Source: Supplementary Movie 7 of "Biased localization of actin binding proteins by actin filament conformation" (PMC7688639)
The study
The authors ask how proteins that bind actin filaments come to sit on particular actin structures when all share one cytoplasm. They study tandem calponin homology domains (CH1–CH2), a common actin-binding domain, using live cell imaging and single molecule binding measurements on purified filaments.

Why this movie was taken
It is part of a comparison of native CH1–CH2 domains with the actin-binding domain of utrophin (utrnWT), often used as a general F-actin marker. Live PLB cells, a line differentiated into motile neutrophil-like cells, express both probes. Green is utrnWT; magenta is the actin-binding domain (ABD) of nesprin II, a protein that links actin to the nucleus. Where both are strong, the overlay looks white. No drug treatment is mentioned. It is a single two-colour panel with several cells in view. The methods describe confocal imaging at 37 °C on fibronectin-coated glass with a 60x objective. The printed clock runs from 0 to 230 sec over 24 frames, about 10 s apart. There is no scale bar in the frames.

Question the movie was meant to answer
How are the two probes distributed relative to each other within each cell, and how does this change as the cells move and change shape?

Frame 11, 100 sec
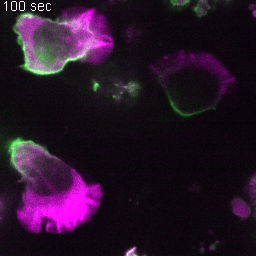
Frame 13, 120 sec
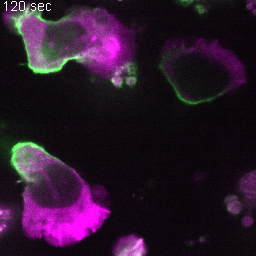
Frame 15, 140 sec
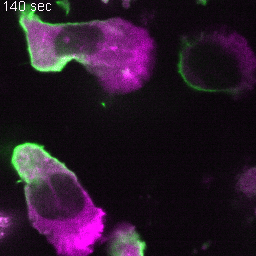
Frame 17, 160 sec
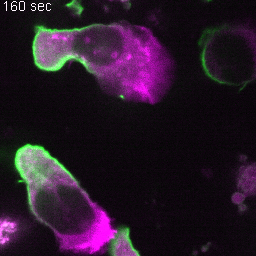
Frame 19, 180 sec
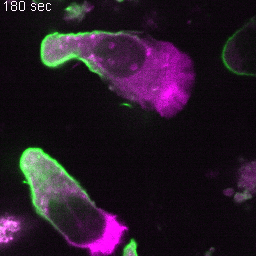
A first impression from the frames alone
UtrnWT takes over a stalled protrusion before it retracts. Frames: the rear-corner sheet is nesprin-rich at 120 s. It becomes utrnWT-rich while still spread at 130-140 s and is drawn in by 160 s. The rear lobe in frames 1-3 makes a similar nesprin-to-utrnWT switch within about 10 s and then withdraws. Inference: the actin network, or its competing binders, may change before contraction, so the probe ratio could predict retraction. Contact with a utrnWT-rich object at the field's upper edge is an alternative source of signal in frames 13-15.

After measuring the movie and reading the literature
Some side lobes swap actin probes before withdrawal
In two crawling neutrophil-like cells, four short-lived side or rear bulges swapped from another actin-binding probe to utrophin's within about ten seconds, while still mostly extended, and were then pulled in, but other bulges withdrew without swapping.

What cannot be settled here: there is no membrane, total F-actin or myosin marker, and frames are 10 s apart. The cause, and the order relative to the first moment of retraction, remain untested. The test of whether withdrawal needs the switch came out against it.

The observation itself holds. At the rear corner of the upper cell a lobe appears by 120 s outside an older utrophin-rich cortex, with nesprin II ABD at its outer rim. By 130 s it has lost 8% of its area, yet the same pixels go from log2(utrn/nesprin) -0.96 to +0.73. By 140 s it has lost a further 55%, and by 160 s it is gone. The channels move in opposite directions, and the lobe core gains utrophin (61 to 107 grey levels). The green object at the upper field edge is separated by a dark gap. The same cell repeats this at its lower left at 80-100 s. The case in frames 1-3 also switches, but its area is already falling.

The PLB movie with utrnLAM in place of nesprin gives two more examples on one cell. So 4 of 5 picked lobes, in 2 cells and 2 of 4 movies, switch before most of their area loss. utrnLAM and utrnWT have similar dwell times near 1 s, so slow loading is an unlikely cause in that pair; nesprin kinetics were not found.

Prediction is only partly supported. Among main-movie rear sectors that had just advanced, the high-ratio half retracted next in 70% and the low-ratio half in 28%. Correcting for prior velocity leaves an association in the nesprin and utrnLAM PLB movies, none in HeLa, and a slightly opposite one in delta-N. Without hand-picking, only 4 of 11 withdrawn, born-magenta patches switched, against 3 of 90 kept ones (omitting the withdrawn right-hand patches). In utrnLAM, kept patches shifted more than withdrawn ones. Capture order may add coloured rims.

The simplest reading is that some failed side protrusions, or blebs, acquire rear-type cortical actin and are pulled in. Filament conformation, competing binders, myosin and cortex regrowth are all untested causes.

The source paper shows front/rear bias in stills and averages and I found no timing in its text or supplement captions. The nearest opened work, in Dictyostelium, already describes cortex replacement in new protrusions with two CH-domain probes; what is left is the link to withdrawal in these four lobes. A decisive test is 1 s simultaneous two-camera imaging with membrane, total F-actin and myosin II markers.

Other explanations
1. Bleb filled with cytosol, then cortex reassembly (about 25% as the whole story for A and B; overlaps the best explanation). For: old green cortex persists under the lobe, and the initial ratio of B is near cytosol. Against: C is well below the cytosolic ratio, and the second utrnLAM event includes a magenta spike. Needs a membrane marker; untested.
2. Age of the network or binding lag alone (about 10%). For: greening without retraction is common in utrnLAM and delta-N. Against: dwell times are about 1.1 s (WT) and 1.3 s (LAM) with similar turnover in cells, and the LAM pair still flips; in main 57 of 58 kept, born-magenta patches stay magenta after 10 s. Nesprin II kinetics were not found reported, so lag is not excluded for the nesprin pair.
3. Sequential channel capture, about 5%. Red later than green would give magenta advancing rims and green retracting rims. Edge asymmetry fits (R-only 29 vs G-only 10 px at A birth; 0 vs 28 next); capture order is not stated in the passages read; my debris test for lag was inconclusive. It may exaggerate rims and C's frame 1, but would not raise green in the lobe core from 61 to 107 in A and B.
4. Overlapping neighbour for A: not supported, dark gap, about 2%. Focus or bleaching: opposed by opposite-sign changes.
5. Persistent front/rear polarity making ratio and velocity correlate without prediction: partly true. The association survives within rear and side sectors of main but not in all movies.

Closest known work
Nearest opened: PMC2275727, Dictyostelium filamin vs alpha-actinin CH ABDs. Same: new protrusions form over the existing cortex, the old cortex breaks down and the filamin probe gathers in the new cortex; in two-colour imaging filamin leaves the new protrusion and stays at the rear; it proposes that a weak ABD on new filaments is later displaced by a tighter binder. Left as new: gain of the rear-type probe in a lobe that then withdraws, 4 lobes in 2 cells.
PMC7688639 (source, opened): same probes and front/rear bias; no switch or retraction timing found.
PMC11378911 (opened), endothelial cells. Same: Rho activity rises before retraction onset, then ERM, then myosin II. Differs: signalling and ERM reporters, minutes not seconds, no ABD pair. It also says protrusion is preceded by a local fall in membrane-proximal actin or ezrin; it cites Bisaria et al. 2020 (PMC8283920), which could not be opened.
PMC7817837 (abstract only): retracting blebs rapidly reassemble actin cortex.
PMC3192770 (abstract only): a myosin S1 probe prefers stretched rear-cortex actin.
PMC3808352 (abstract only): filamin-A is needed for neutrophil uropod retraction.

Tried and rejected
Neighbour overlap, saturation, bleaching and defocus as the cause of A and B. The all-patch test gave 6 of 13 born-magenta withdrawn patches green at +1 against 1 of 58 kept, Fisher p 8e-5; I do not rely on it, since four of the six lie at x>200, by position with the right-hand cell. Omitting x>200 leaves 2 of 7 withdrawn. The earlier patch test (main AUC of change 0.68, p 0.018) had similar contamination, from debris and probably the right-hand cell's dark interior. Debris-centroid test for channel lag: inconclusive. LAM-3 proved not a usable lobe ROI because cell body enters it. A general retraction predictor is rejected: delta-N and HeLa show none, utrnLAM kept patches shift more than withdrawn ones, and front ruffles withdraw while magenta (frames 2, 3, 15, 20).

